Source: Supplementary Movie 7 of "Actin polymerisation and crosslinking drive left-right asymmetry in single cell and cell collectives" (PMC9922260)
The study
The authors grow human foreskin fibroblasts (HFF) on fibronectin micropatterns of set shape, singly or in groups, and test how actin-associated proteins and actin drugs affect the left-right asymmetry of the actin cytoskeleton and of cell alignment.

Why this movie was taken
Most single cells in the study were on circles; here one control cell is confined to an elliptical fibronectin pattern (aspect ratio 1:2, about 34 by 68 µm), long axis vertical. The same cell is shown twice: left, mRuby-LifeAct (yellow) labels actin; right, GFP-VASP (magenta) marks focal adhesions. Spinning-disc confocal, z-stacks shown as maximum projections. Imaging began about 3 h after plating, and the sequence starts once the cell fills the pattern. One frame every 3 min for about 17 h; the clock is hh:mm. No drug is added. No scale bar.

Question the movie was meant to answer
How are actin fibres and focal adhesions arranged in an elongated cell, and how, if at all, do their arrangement and orientation relative to the long axis change over time?

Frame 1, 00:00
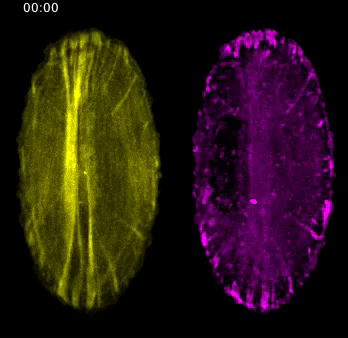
The fibroblast has spread to the limits of its elliptical fibronectin island and has already built a contractile system aligned with its long axis. In such cells, integrin-based focal adhesions anchor actin bundles to the matrix. Formins and VASP promote filament growth at the adhesions, and myosin II pulls on the bundles; tension in turn enlarges the adhesions. On circles, other work shows that HFF actin starts as a ring-like, circumferential pattern. Radial fibres then grow inward from edge adhesions while transverse fibres, parallel to the edge, move toward the centre along them; the radial fibres later tilt with one handedness, giving an anticlockwise swirl, before parallel fibres form (PMC6432717). This movie asks what an elongated boundary does to that sequence.

Here LifeAct shows thick longitudinal stress fibres gathered into a cable near the midline and splaying toward both poles. VASP marks the largest adhesions where they end, elongated along the fibres, as expected if tension is highest there. Adhesions along the flanks are mostly small, with a few larger patches. From the flanks and shoulders, a few thin, VASP-decorated fibres run obliquely inward, probably radial fibres. The isolated internal VASP spot may be an aggregate, since it lacks an obvious fibre of its own. No consistent tilt of the main bundles is evident yet, and one frame cannot show whether they will rotate.

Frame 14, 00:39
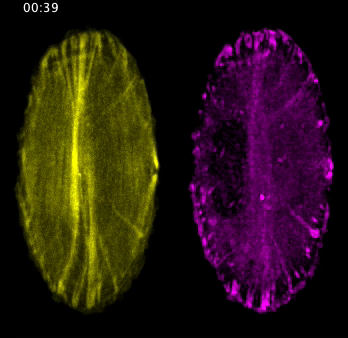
The cell is feeding its midline cable from both sides: fine actin fibres parallel to the flanks slide inward at roughly 0.15 µm/min and converge on the cable, which still joins the two poles with no sustained turn. On circles, transverse fibres parallel to the edge move inward in a similar way, a flow attributed to myosin II contraction (PMC6432717), so these flank fibres are probably their equivalent in an elongated cell. The cable has become narrower and the strands at its upper end have drawn closer, as expected if sliding fibres are bundled there. A thin transverse arc crosses the splayed strands behind the upper pole.

Adhesions turn over faster along the flanks. A large VASP patch on the lower right flank shrinks, while one at mid-flank strengthens where bright edge actin bundles meet, suggesting that peripheral tension is being redirected to a new anchor. The adhesion at the foot of the nearby oblique fibre becomes more compact, yet the fibre keeps nearly the same angle. Radial-type fibres around the lower pole become clearer, without a shared chiral tilt.

The internal VASP spot drifts slightly, favouring a mobile aggregate. The VASP-poor oval beside the cable is probably the nucleus.

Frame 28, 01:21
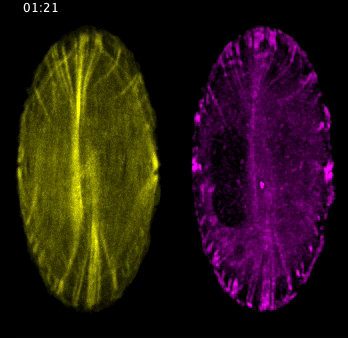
The cell is exchanging its oblique fibres while the longitudinal cable stays anchored at both poles. On the lower right flank, the VASP-lined fibre and its adhesion fade together from about 01:00 and are nearly gone by 01:21. Joint loss suggests they depend on each other: without an anchor a fibre cannot hold tension, and without tension an adhesion tends to disassemble. Which failed first is unclear.

Meanwhile, thin VASP-bearing fibres appear or sharpen at both upper shoulders, probably through adhesion-based actin assembly. Near the upper left pole, broad adhesion patches give way to slender streaks pointing inward. The fibres slope toward the midline from both sides, so they still look radial rather than tilted with one handedness.

A stronger VASP patch at the left mid-flank now faces the persistent right one, and edge actin meets at both, so peripheral tension may have anchors on both sides. The probable nucleus has shifted slightly toward the lower pole, while the VASP aggregate has drifted the opposite way.

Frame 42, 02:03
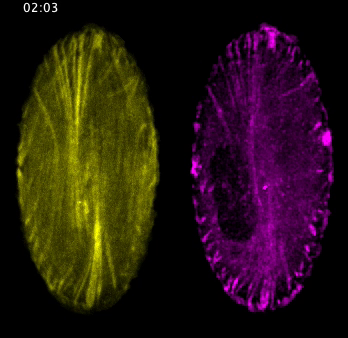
The cell's contractile axis is loosening at mid-cell while its polar parts hold: actin in the cable near the cell centre broadens and loses more than half its contrast by 02:03, yet the upper bundle and the lower polar bundle stay bright. What looked like one pole-to-pole cable now appears as two bundles that met or overlapped near the lower third. The strand joining the upper bundle to the lower left pole fades by about 01:48. The upper bundle's inner part then dims, and a small actin hook appears at its end, possibly a slack or buckled fragment after lost tension.

Toward the upper pole, the bundle opens into a fan of separate strands facing slender VASP-rich adhesions. The upper left flank fibre lengthens inward and bends toward the long axis, while a right shoulder fibre fades, so any shared chiral tilt remains unproven.

The right mid-flank adhesion dwindles from about 01:42, as another nearer the upper pole strengthens; its left counterpart persists. The nucleus moves farther toward the lower pole and its lower end swings toward the midline, where the VASP-marked bundle bends around it.

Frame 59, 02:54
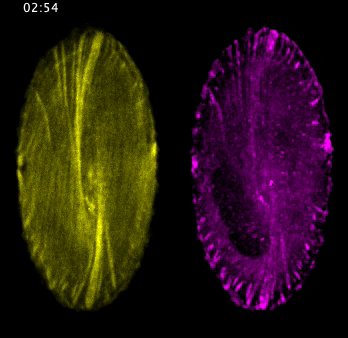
The cell is rebuilding its upper bundle as far as mid-cell, so part of the loosening seen at 02:03 was temporary. Strands of the upper fan merge into a thicker bundle ending at the large VASP-rich polar adhesion, probably through myosin-driven coalescence, though added filaments could also thicken it. The bundle brightens again down to the cell centre, but its innermost stretch, beside the tip of the lower bundle, stays broad and dim, so the two bundles are not rejoined into one tight cable. Force could pass between them if they are crosslinked; the movie does not show that link.

At this junction, the VASP line along the nucleus shortens from about 02:21 into a compact streak, matching the actin hook. This favours a detached fibre contracting or collapsing. The nucleus keeps moving toward the lower pole, its lower end swinging toward the midline.

A VASP-rich rim, probably a brief protrusion, spreads from the lower pole along the right flank by 02:21, then subsides. The right shoulder fibre disappears and the upper left one shortens, so the oblique fibres still show no shared chiral turn.

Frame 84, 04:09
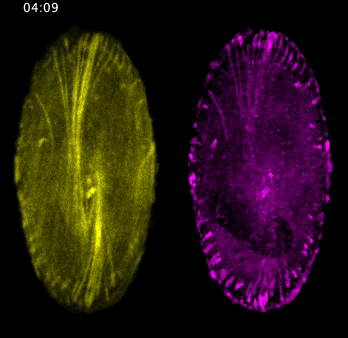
The cell's interior is now circulating anticlockwise as viewed, and the nucleus turns the same way while the stress-fibre axis stays put. Small VASP puncta drift toward the lower pole on the left and toward the upper pole on the right, as well as inward. The VASP-poor oval loses its steep tilt as its lower end sweeps past the midline between about 03:06 and 03:45; that end now lies on the far side of the lower actin bundle. The bundle keeps its polar anchor and course, so the nucleus probably slips above or below it; the projection cannot tell which. VASP signal now divides the nuclear shadow, perhaps an overlying fibre or a groove pressed into the nucleus. Nuclear turning therefore need not mean that the main bundles are turning.

The upper bundle resolves again into parallel strands, and short VASP-tipped fibres multiply at the right shoulder, suggesting renewed adhesion-based assembly. The right mid-flank adhesion shrinks markedly after 03:30. The upper left oblique fibre persists at a similar slope. The midline hook has condensed into a compact, VASP-rich body, supporting collapse. The main bundles do not yet share a chiral tilt.

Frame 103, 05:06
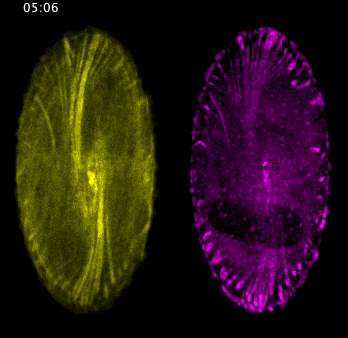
The nucleus continues turning until it lies almost straight across the cell, while the stress fibres still run pole to pole. Its far end swings up the right side as its opposite end settles toward the lower pole, continuing the same turn. Actin and VASP lines now cross the nuclear shadow on nearly their old course, favouring fibres passing above or below the nucleus over fibres carrying it round. VASP puncta circulate anticlockwise too, so perinuclear actin flow is a good candidate for the drive; microtubule motors are not excluded.

The lower bundle separates into several strands, and its dominant polar adhesion gives way to a row of slender ones, probably sharing the load. The upper bundle's lower extension fades, while the compact midline body stretches along the axis, so it may be pulled or incorporated by the lower bundle rather than simply collapsing. The two bundles now bow in opposite directions, the upper one left and the lower one right of the midline, a matched handedness that fits the same circulation.

Both mid-flank adhesions dwindle; a right one nearer the lower pole strengthens by 04:36, then shrinks somewhat. The upper left oblique fibre keeps its slope, so the oblique fibres do not share a tilt.

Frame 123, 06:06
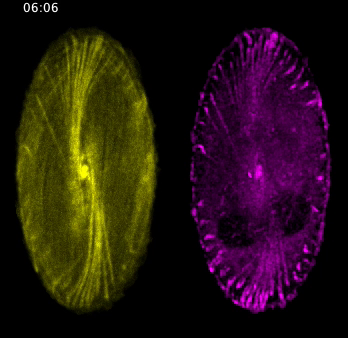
The cell is joining its two polar bundles into one continuous, S-shaped axis through the compact midline body. That body shifts toward the upper bundle as its VASP streak shortens, and from about 05:45 actin runs through it without an obvious gap. It now looks more like a junction than debris, possibly kept compact by myosin, though force transfer is unproven.

Near the upper pole, the dominant strand gives way to a fan of similar fibres with slender VASP adhesions, spreading the anchorage. The upper left oblique fibre straightens and lengthens inward, consistent with greater tension.

The nucleus turns slightly past transverse, anticlockwise as viewed, and a broader VASP-bearing band splits its shadow into two lobes, favouring a groove pressed by the fibres. A small VASP spot also swings anticlockwise around the midline body, in keeping with central swirling.

The S-shaped bow keeps the handedness seen at 05:06, yet the overall axis is not rotating: the average fibre lean from the long axis is still only about 3°.

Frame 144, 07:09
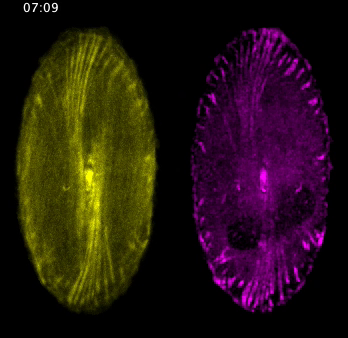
The cell's centre keeps swirling slowly anticlockwise as viewed while the poles hold the S-shaped axis in place. The small VASP spot travels from beside the midline body to beneath it by about 06:48, then stays close, while the split nucleus turns roughly another ten to fifteen degrees the same way. The matching direction strengthens the case for shared central actin flow, though neither motion reveals the motor.

The midline body shifts toward the lower pole and lengthens along the axis, as if pulled or incorporated by the lower bundle. The upper bundle's inner part dims, so the continuity I inferred at 06:06 may be weakening. At the upper pole, the load probably spreads over more even strands as the dominant VASP patch fades.

The upper left oblique fibre, apparently taut earlier, fades after 06:36. Fine actin still slides inward from both flanks toward the axis, so the bundles continue to be supplied from the sides. Meanwhile adhesions build on the lower right flank from about 06:48, renewing side anchorage there.

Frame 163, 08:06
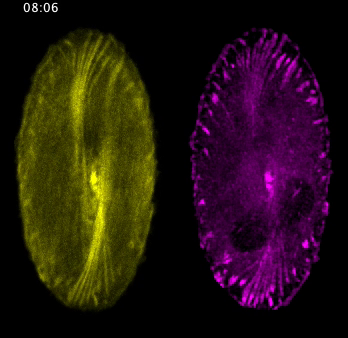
The cell is drawing each polar bundle tighter, and its S-shaped axis is bowing further with the same handedness. The strands of the lower bundle merge into a thick cable that bulges right of the midline, with feet fanning to the lower left. The upper strands gather left of the midline, with fibres curving in from the right shoulder. There a radial-type fibre lengthens behind large VASP-rich adhesions, suggesting growth and tension. These opposite displacements fit anticlockwise central flow with the ends held by adhesions, though myosin-driven bundling could add to the bend. Fine actin still slides in from both flanks, adding material for that bundling.

The nucleus turns only a few more degrees that way, its lobes now well separated. The midline body shifts with the lower cable, its VASP breaking into beads that trail into it. Only thin strands from the upper bundle pass beside it, so a single continuous axis remains doubtful.

On the lower right flank, a VASP-rich rim flares around 07:18–07:27, then the outer adhesions fade and one compact inner adhesion persists: the renewed anchorage was mostly brief.

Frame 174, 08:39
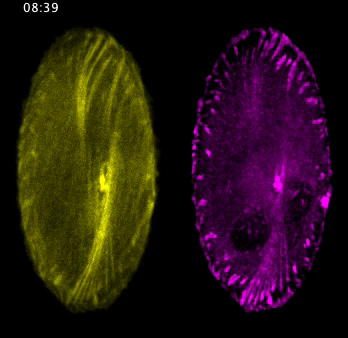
The cell is shifting load toward a new diagonal set of fibres, so a shared lean of about 10° is now appearing in both halves alongside the S-shaped bow. The lower cable extends beyond the midline body toward the curved right-shoulder fibre, leaving a short, faint gap. Growth, recruitment of faint filaments or end-to-end linking could explain this; a mechanical connection is not shown. Meanwhile the upper bundle's inward extension fades, and its strands separate toward the right shoulder, where slender VASP adhesions anchor several fibres.

The right mid-flank adhesion strengthens by 08:18 and persists. By 08:39 an oblique actin fibre runs from it inward and toward the lower pole, leaning the same way as the cable rather than radially; tension along it probably helps stabilise the adhesion. The compact inner adhesion nearer the lower pole shrinks.

Fine actin keeps sliding in from the left flank while the inflow from the right slows. The midline body moves right with the cable, as unbalanced inflow might push it, and its VASP forks along the actin. The nucleus barely turns, so this fibre reorganisation does not depend on continued nuclear rotation.

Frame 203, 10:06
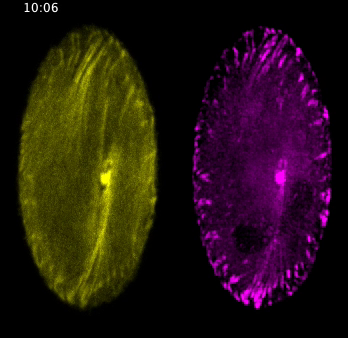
The cell is dispersing its dominant bundles into finer, leaning fibres. The thick inner part of the upper bundle dissolves by about 09:24. In its place, shorter strands build behind slender VASP adhesions at the upper pole, sloping toward the right shoulder, with fainter, roughly parallel fibres to their left. This suggests fresh adhesion-based growth, with the lean spreading among fibres rather than the old cable rotating bodily. Small fibres at the upper left shoulder still look partly radial.

The lower cable keeps its curve and polar feet but dims after about 09:36, and its extension toward the right shoulder weakens, so the link suggested at 08:39 was not consolidated. The midline body rounds up, its VASP fork closing into one compact mass; that weakens my idea that it was being teased into the cable and favours local contraction.

The large right mid-flank adhesion gives way to several smaller ones as its oblique fibre fades, while adhesions multiply on the lower right shoulder, probably sharing the load. The nucleus stays nearly still.

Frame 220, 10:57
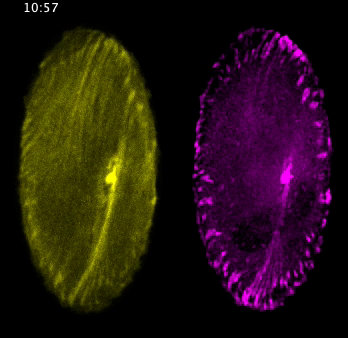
The cell is now turning the shared lean into a near-parallel array. Fine actin fibres fill much of the upper half, running from the left flank toward the upper pole and right shoulder, while the upper left shoulder loses its larger, partly radial VASP streaks. The anchorage shifts the same way: VASP streaks at the upper pole shorten as adhesions at the right shoulder enlarge, clearly by 10:39, probably under growing tension along leaning fibres.

The lower cable narrows and brightens again, so its dimming at 10:06 was temporary. Its upper part moves toward the right flank and its brightest foot shifts left at the lower pole, giving a modest clockwise tilt as viewed. The VASP loop above the midline body opens by about 10:30 into a streak aimed at the right-shoulder fibre, and faint actin now nearly bridges them. The link I thought had failed may be re-forming, though force transfer is unproven. The nucleus stays nearly still, so this reorientation does not require it to turn.

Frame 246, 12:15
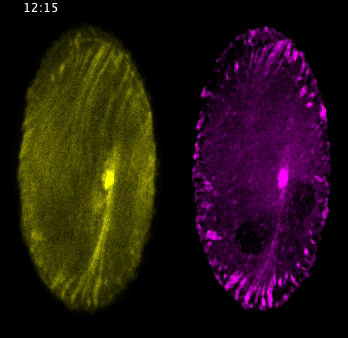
The cell keeps its leaning array in the upper half while the lower cable swings back toward the long axis, so the clockwise tilt I noted at 10:57 did not keep building there. The cable's single dominant foot gives way from about 11:48 to several strands, with new feet nearer the centre of the lower pole. There VASP marks a row of long, slender adhesions, probably sharing the load and resetting the cable's direction.

In the upper half, the lean is clear through 11:48; fibres then persist best behind the upper pole and right shoulder, while those toward the left flank fade. By 12:15 a thin actin arc spans the upper pole, perhaps a new transverse fibre.

The midline body condenses into a smooth oval by about 11:36, losing its VASP streak toward the right shoulder; only faint actin remains above it, so the possible link has weakened again. The right mid-flank adhesion dwindles after 11:09, while one on the lower left flank persists. The nucleus barely turns.

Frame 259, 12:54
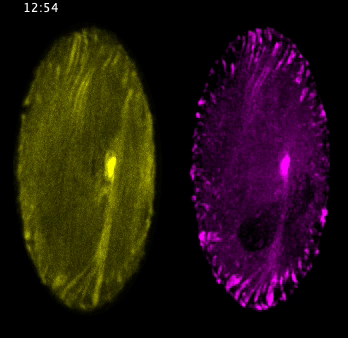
The cell is regrouping its leaning upper fibres into tighter bundles while its lower cable regains a path toward the right shoulder. By 12:36 the upper strands converge left of the midline, with VASP strengthening along the bundle as well as at its adhesions. They then separate into staggered, parallel segments. This suggests myosin-driven gathering followed by re-spacing, though fibre turnover could contribute. New longitudinal strands sharpen on the left side of the upper pole behind slender VASP adhesions, so anchorage spreads back from the right shoulder and the upper fibres' average lean eases from about 16° to 11°.

From about 12:42, a right-shoulder fibre brightens, and by 12:54 its actin passes beside the midline body toward the lower cable. The link I called weakened at 12:15 is therefore returning; the midline body's shift of about 3 µm toward the upper pole fits greater pull from that side, but does not prove it. The cable thickens onto one dominant foot, so its load-sharing among several feet was brief. The transverse actin arc is gone, too.

The left nuclear lobe stays put, while the right becomes harder to distinguish.

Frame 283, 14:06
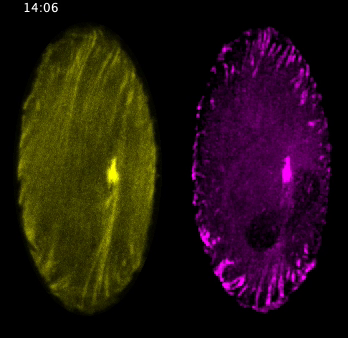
The cell is lengthening its leaning upper fibres into a more continuous, near-parallel array, while spreading the lower cable's load again. The staggered upper segments give way to long strands running from the upper pole and right shoulder toward the left flank. VASP fades along them but persists at their end adhesions, so segments may have joined or elongated and then lost internal VASP. Their lean steepens to about 17° from the long axis, whereas the lower fibres lean the same way by only about 10°.

From about 13:30 the cable splits into several strands behind long, slender polar adhesions, and VASP along its nuclear crossing fades. The right-shoulder fibre also weakens by 14:06, so the returning link was again short-lived. The midline body shifts slightly toward the lower pole, tapering upward.

The right mid-flank adhesion disperses, while lower-left patches open into a VASP-rich loop from about 13:42, probably adhesions rearranging around a zone of low adhesion. The right nuclear lobe becomes distinct again, so its loss at 12:54 was temporary, and the nucleus resumes a slow anticlockwise turn of about 5°.

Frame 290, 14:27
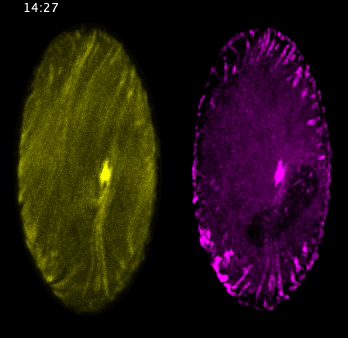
The cell is steepening the lean of its upper fibres while its lower cable bends back toward the long axis, so the two halves diverge further than at 14:06. In the upper half the main bundle and its neighbours now run at just over 20°, from the pole and right shoulder down toward the left flank. Their polar adhesions hardly move, so the inner parts of the fibres are probably sliding or being replaced while the ends stay anchored.

The midline body moves left by nearly 2 µm, and the cable's nuclear crossing shifts with it, leaving the lower part almost upright above its fanned feet. As the cable sweeps across, the left nuclear lobe shrinks and the right one widens toward it; by 14:24 the shadow is nearly continuous where VASP had divided it. This supports a groove pressed by the fibres that moves with them and is now relaxing, while the nucleus turns another few degrees anticlockwise.

The lower-left VASP loop breaks open from about 14:18 into marginal patches and a slender inward streak, so it was a brief adhesion rearrangement.

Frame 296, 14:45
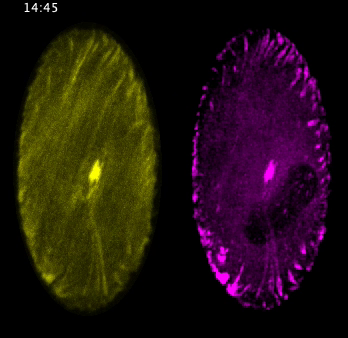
The cell is bending its actin axis around the moving midline body, so its lower cable now leans against the upper fibres. The body travels another 2.5 µm or so toward the left flank, while the cable's main polar foot hardly moves. The cable therefore swings anticlockwise past the long axis, while the upper fibres keep the other slant, about 25°, and finer fibres at the lower left still share it. Fine actin now slides in faster from the right flank than from the left, so unbalanced inflow could be carrying the body and cable leftward; the force itself is not visible.

The cable thins as it swings, and short oblique actin strands appear left of its upper part, perhaps filaments peeling away. The main upper bundle also dims, while a right-shoulder fibre sharpens and curves toward the midline body, with adhesions enlarging behind that shoulder.

The left nuclear lobe recovers and a narrow VASP-marked division persists, so the relaxing groove I proposed at 14:27 was premature; it has shifted and narrowed instead. The nucleus itself continues its anticlockwise turn. At the lower left, an inner VASP patch separates from the margin, so adhesion remodelling continues there.

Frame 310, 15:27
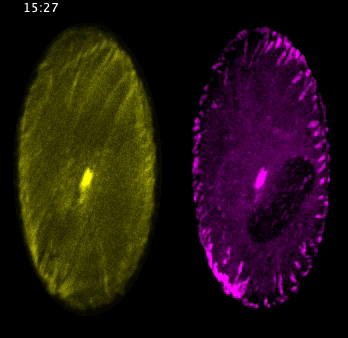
The cell is abandoning its lower cable and moving that anchorage toward the lower left shoulder, so the opposing lean of the cable is giving way to a shared diagonal. The cable's actin thins as VASP fades along its nuclear crossing, largely gone by 15:12; only a faint stub remains above shrinking polar adhesions. Meanwhile, lower-left VASP patches consolidate into a nearly continuous marginal band, with short actin fibres rising obliquely inward from it. They lean like the upper fibres, whose strongest adhesions now lie behind the right shoulder. The lower half thus realigns mainly by replacing fibres, probably through assembly at the new adhesions, rather than by swinging the old cable. The lean averaged over the cell reaches about 19°.

As the crossing disappears, the nucleus regains a single smooth outline, strong support for a reversible groove pressed by the cable. It also turns about 9° anticlockwise and starts to rise along the right flank, so loss of the cable may have freed it. The midline body drifts another 2.5 µm or so left and toward the lower pole, mostly before 15:06, then nearly stops. The main upper bundle also breaks down, leaving a short segment.

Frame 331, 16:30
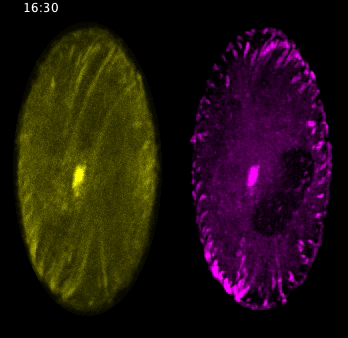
The cell is rebuilding long fibres along the shared diagonal, so the breakdown seen at 15:27 was another round of replacement. In the upper half, scattered segments give way, most clearly from 16:09, to long, curved bundles running from the upper pole and right shoulder toward the midline body, probably by joining and growth at the VASP-rich adhesions behind them. Other fibres rise from the lower-left feet, but one foot nearer the lower pole's centre supports a strand with the opposite slant, so alignment is incomplete. No continuous path links the halves.

The lower-left marginal VASP band resolves into separate adhesions as these fibres sharpen, probably dividing the load. A curled, VASP-bearing filament wanders freely over the upper half between about 15:48 and 16:03, changing place and shape every frame, so it is unanchored: a released fibre or debris above the cell.

The midline body resumes a slow leftward drift of about 2 µm. The nucleus glides nearly 3 µm toward the upper pole along the right flank, turning about 7° anticlockwise. It again narrows into two lobes by 16:30 without an obvious thick cable crossing it, so my cable-pressed groove explanation may be incomplete; finer fibres could contribute.

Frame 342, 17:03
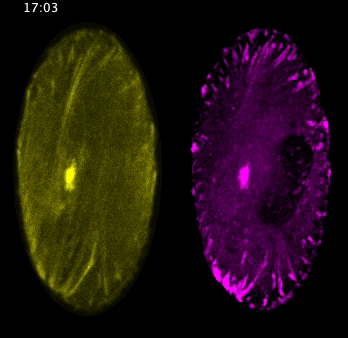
The cell is gathering its diagonal fibres into fewer, stronger bundles, with no sustained rotation of the whole axis. In the upper half, two long bundles draw together by about 16:51 and VASP strengthens along the merged bundle, consistent with myosin-driven coalescence. The right-shoulder fibre fades. The merged bundle's inner end moves left and nearly parallels the long axis beside the midline body, which drifts about 2 µm the same way.

From about 16:48, a VASP-lined fibre strengthens from the lower-left feet but bends sharply inward, probably where it joins or is pulled sideways by another strand. The opposite-slant strand persists, so alignment remains incomplete. Adhesions strengthen at both mid-flanks where edge actin brightens, suggesting renewed peripheral tension.

The nucleus moves another 2 µm or so toward the upper pole and turns about 7° anticlockwise. VASP dividing its lobes fades after about 16:36, but its waist persists at about 5 µm between 8 µm lobes, so the constriction was not momentary. Over 17 hours, the elongated boundary has kept fibres broadly longitudinal, while their average lean has grown from near zero to about 15° and their anchors have repeatedly changed.

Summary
The fibroblast keeps a contractile actin network under tension between integrin adhesions. From the start, fine fibres parallel to the flanks slide inward at roughly 0.1–0.2 µm/min and feed the midline bundles, like the centripetal transverse fibres known on circles (PMC6432717). Other fibres probably grow behind VASP-rich adhesions while myosin II gathers them. At 00:00 stress fibres already run pole to pole. By 04:09 the cable is separate upper and lower bundles meeting near a compact body rich in actin and VASP. In these first hours VASP puncta circulate anticlockwise, and from about 05:06 the bundles bow into an S of matching handedness. By 08:39 both halves share a diagonal lean, and from 10:06 to 14:06 finer, near-parallel fibres take over. At 14:45 the lower cable leans against the upper fibres as the body moves left. The cable is lost by about 15:27, and new fibres from lower-left adhesions restore the diagonal. The array therefore reorients by replacing, sliding and merging fibres, while the nucleus turns almost end over end. Motors and forces are inferred, since neither myosin nor tension was imaged.

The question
Largely answered for this cell. Actin fibres are broadly longitudinal from the first frame. Large, slender adhesions cluster at the poles, where main fibres end, with smaller, short-lived ones along the flanks. Over time the array acquires a clockwise lean from the long axis as viewed: about 2–3° on average for six hours, about 10° by 09:00, a peak near 19° at 15:27 and about 15° at 17:03. In the upper half it reaches 25°. The increase is uneven: it eases around 13:00, the lower cable reverses at 14:45, and one strand still opposes it at 17:03. Upper-pole adhesions turn with or ahead of the fibres, from nearly parallel to over 20°, and anchorage extends to the right shoulder and lower left. Compare 00:00, 08:39, 15:27 and 17:03. The lean fits inner ends carried anticlockwise while outer ends stay anchored. In the study's other elliptical cell, low latrunculin A takes a slight lean of this sense to the opposite one. One cell cannot establish population-level handedness, and initial fibre assembly preceded imaging.

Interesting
1. The nucleus turns almost 160° anticlockwise as viewed, fastest before 06:06; another 40° or so comes after 08:39, and from about 15:00 it also glides several micrometres toward the upper pole. The study's circular control cell turns its Hoechst-labelled nucleus the same way, more than a full turn in 14 h, and its enucleated cell still swirls, so the nucleus is probably carried by actin flow. Microtubule motors are not excluded here. LINC-complex or myosin inhibition would separate these.

2. The compact midline body persists from about 04:09, travelling right and then left by many micrometres. It moves right when inflow from the right flank weakens, and left when inflow from the left is the weaker, so unbalanced inflow may position it. It may be a fibre junction or a collapsed fibre remnant. Laser cutting beside it, FRAP, and myosin or α-actinin imaging would test whether it carries force.

3. The nuclear shadow divides and rejoins, often beneath or above a fibre bundle. Mechanical indentation is plausible, and the single labelled nucleus in the circular cell also shows a waist as fibres cross it. Yet the waist that returns at 16:30 lacks a thick cable and persists to the end. Z-resolved lamin imaging with bundle ablation would decide.

